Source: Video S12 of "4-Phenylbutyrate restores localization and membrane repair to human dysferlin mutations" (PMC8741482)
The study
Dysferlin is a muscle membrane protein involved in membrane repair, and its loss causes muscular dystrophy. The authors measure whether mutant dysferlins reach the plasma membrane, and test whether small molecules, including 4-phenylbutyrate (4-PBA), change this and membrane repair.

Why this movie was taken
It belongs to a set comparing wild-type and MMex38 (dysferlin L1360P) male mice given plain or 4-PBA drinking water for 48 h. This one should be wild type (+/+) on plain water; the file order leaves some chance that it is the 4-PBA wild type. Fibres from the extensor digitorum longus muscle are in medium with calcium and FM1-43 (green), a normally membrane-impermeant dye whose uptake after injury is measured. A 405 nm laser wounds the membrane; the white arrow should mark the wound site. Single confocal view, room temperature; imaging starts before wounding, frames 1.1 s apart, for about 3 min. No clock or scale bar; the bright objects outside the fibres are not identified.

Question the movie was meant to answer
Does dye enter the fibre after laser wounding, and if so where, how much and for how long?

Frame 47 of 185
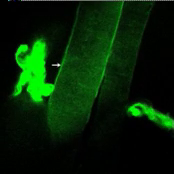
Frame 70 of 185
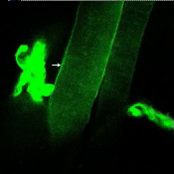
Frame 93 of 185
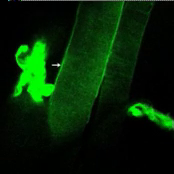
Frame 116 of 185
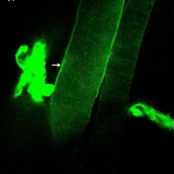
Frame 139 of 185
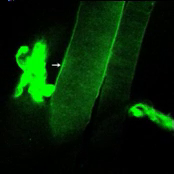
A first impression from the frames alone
Late dye gain at the wound starts only after the bleached spot refills, and does not slow down. Seen in frames, with the notes' estimates: the zone under the rim is near its starting level at frame 47, about a tenth above at frame 93, nearly a fifth at 116, a quarter at 139, over a third at 162 and about half at 185. The rise is close to linear and perhaps steeper at the end. Established: dye entry through a closing hole should be fastest early and then plateau. Inference: this course suggests a second, later process, such as endocytosis of stained sarcolemma, membrane delivery to a repair site, slow opening of surface folds, or a small leak that never closes. A single entry-area value would merge this phase with entry through the original hole.

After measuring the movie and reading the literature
Wound glow starts early, partly fibre-wide
In this one healthy mouse muscle fibre the laser wound keeps brightening slowly for three minutes, but the rise begins as soon as the laser stops, part of it also occurs along unwounded edges of the same fibre, and the paper's own graph already shows a slow late rise.

A laser puncture lets FM1-43 into a muscle fibre until the membrane seals. The first reader saw this wild-type fibre brighten late and steadily at the wound and proposed a second, later process. What causes the gain cannot be tested here: that needs dye washout, a second dye or blocked endocytosis.

The brightening is real. With drift removed, the zone just under the wounded edge falls from 75 to 60 grey levels with the flash, is near baseline by frames 41-54 and ends at 112, without slowing.

The late start is not. The signal climbs from frame 9 onward, quickly while the bleached spot refills. It recrosses baseline at frame 30 at the edge, 59 just beneath and 111 deeper, so 'onset' reflects bleach and depth. The three testable other fibres also gain locally straight from the trough.

Part of the gain is not specific to the wound. The opposite edge gains 40% and the same edge far away 43%, against 47% at the wound; fractional slopes at the wound and opposite rims are indistinguishable. Near flanks gain only 17-19% at the rim, however. Of 37 grey levels gained beneath the rim, 5, 19 or 26 remain after subtracting the opposite side, flanks or distant edge. A local patch therefore remains, and its size depends on the reference. The flat fibre core excludes a global gain change; continued surface staining or slight focus change could explain the shared part. Distant brightening appears in two of four fibres, so it is not a general rule.

Some measurements count against my reading. The local excess slows to mid-movie but picks up again after frame 139 against all three references (10.5 to 19.4 over flanks). Rim excess over flanks does not slow after frame 47. The deeper zone steepens late. A mutant 4-PBA fibre barely slows, and the wild-type 4-PBA fibre may accelerate, but it bends. Unwounded flank also steepens late, so I favour shared brightening plus early entry or a small leak, and keep a second process as a minor possibility.

The paper already plots this course. Figure 4F uses this fibre; Figure 4G's wild-type mean dips slightly, then climbs to about 95 at frame 180 with no plateau. Supplementary myotube curves also rise slowly in wild type. The text does not comment, and Methods describe only subtraction of the pre-wound value. What remains is a technical caution: include an unwounded edge when reading small late gains as wound entry.

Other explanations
1. Small leak that never fully closes. For: local excess persists to the end; the unrepaired mutant shows a far larger version (sub-rim 3.3-fold); inward spread would steepen deeper zones late. Against: at the opposite, unwounded rim brightening is equally large. About 25%; may be the local part in the account above.
2. Delayed second process (endocytosis, membrane delivery, opening folds). For: late pick-up of sub-rim excess (flanks 10.5 to 19.4, non-overlapping intervals; opposite 0.2 to 9.7). Against: no gap before the rise; excess is still fastest early; unwounded flank also steepens late (row 74 sub-rim 6.3 to 22.6), so the reference itself is changing. About 10%.
3. Drift, focus, encoding or debris glare alone. Drift corrected, no steps, bath flat (1.0 to 1.3). Focus could give shared brightening and the late pick-up but not easily the patch centred at the arrow. About 5%.

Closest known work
Nearest: PMC8741482 (source, opened) plots the same dip and late rise as a group mean. Left over here: the comparison with unwounded edges in one fibre, a methods point.
PMC4992861 (passages opened): normal mouse fibres after ultraviolet laser in FM1-43 show only minimal influx to 300 s; no late phase in passages read.
PMC4546166 (passages opened): wild-type myotubes show a transient FM 1-43 increase, with a remote site measured too; same control idea, opposite course.
PMC7432481, PMC6594621 (passages opened): FM1-43 entry curves as repair readout; no late wild-type process in passages read.
PMC3776555 (passages opened): wound-triggered caveolar endocytosis repairs muscle fibres; possible mechanism, no FM1-43 match found in the text.
PMC5031802 (passages opened): dysferlin-dependent lipid transport from neighbouring sarcolemma to the repair patch; possible mechanism, different label and species.

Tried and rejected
My first draft said the excess is fastest early and not late and that most of the gain is shared; a check showed a late pick-up and that the shared part depends on the reference, so both were narrowed. Fixed areas in the main movie rejected for drift. Edge tracking in mmc16 locked on the arrow (constant rim), so a fixed area was used; drift there is 0.4 px or less. mmc14 late values are unreliable by either method because the fibre bends. Rim width on the faint distant left edge was unusable. Detection check: mutant mmc15 gives 3.3-fold sub-rim with distant sub-rim 1.02.

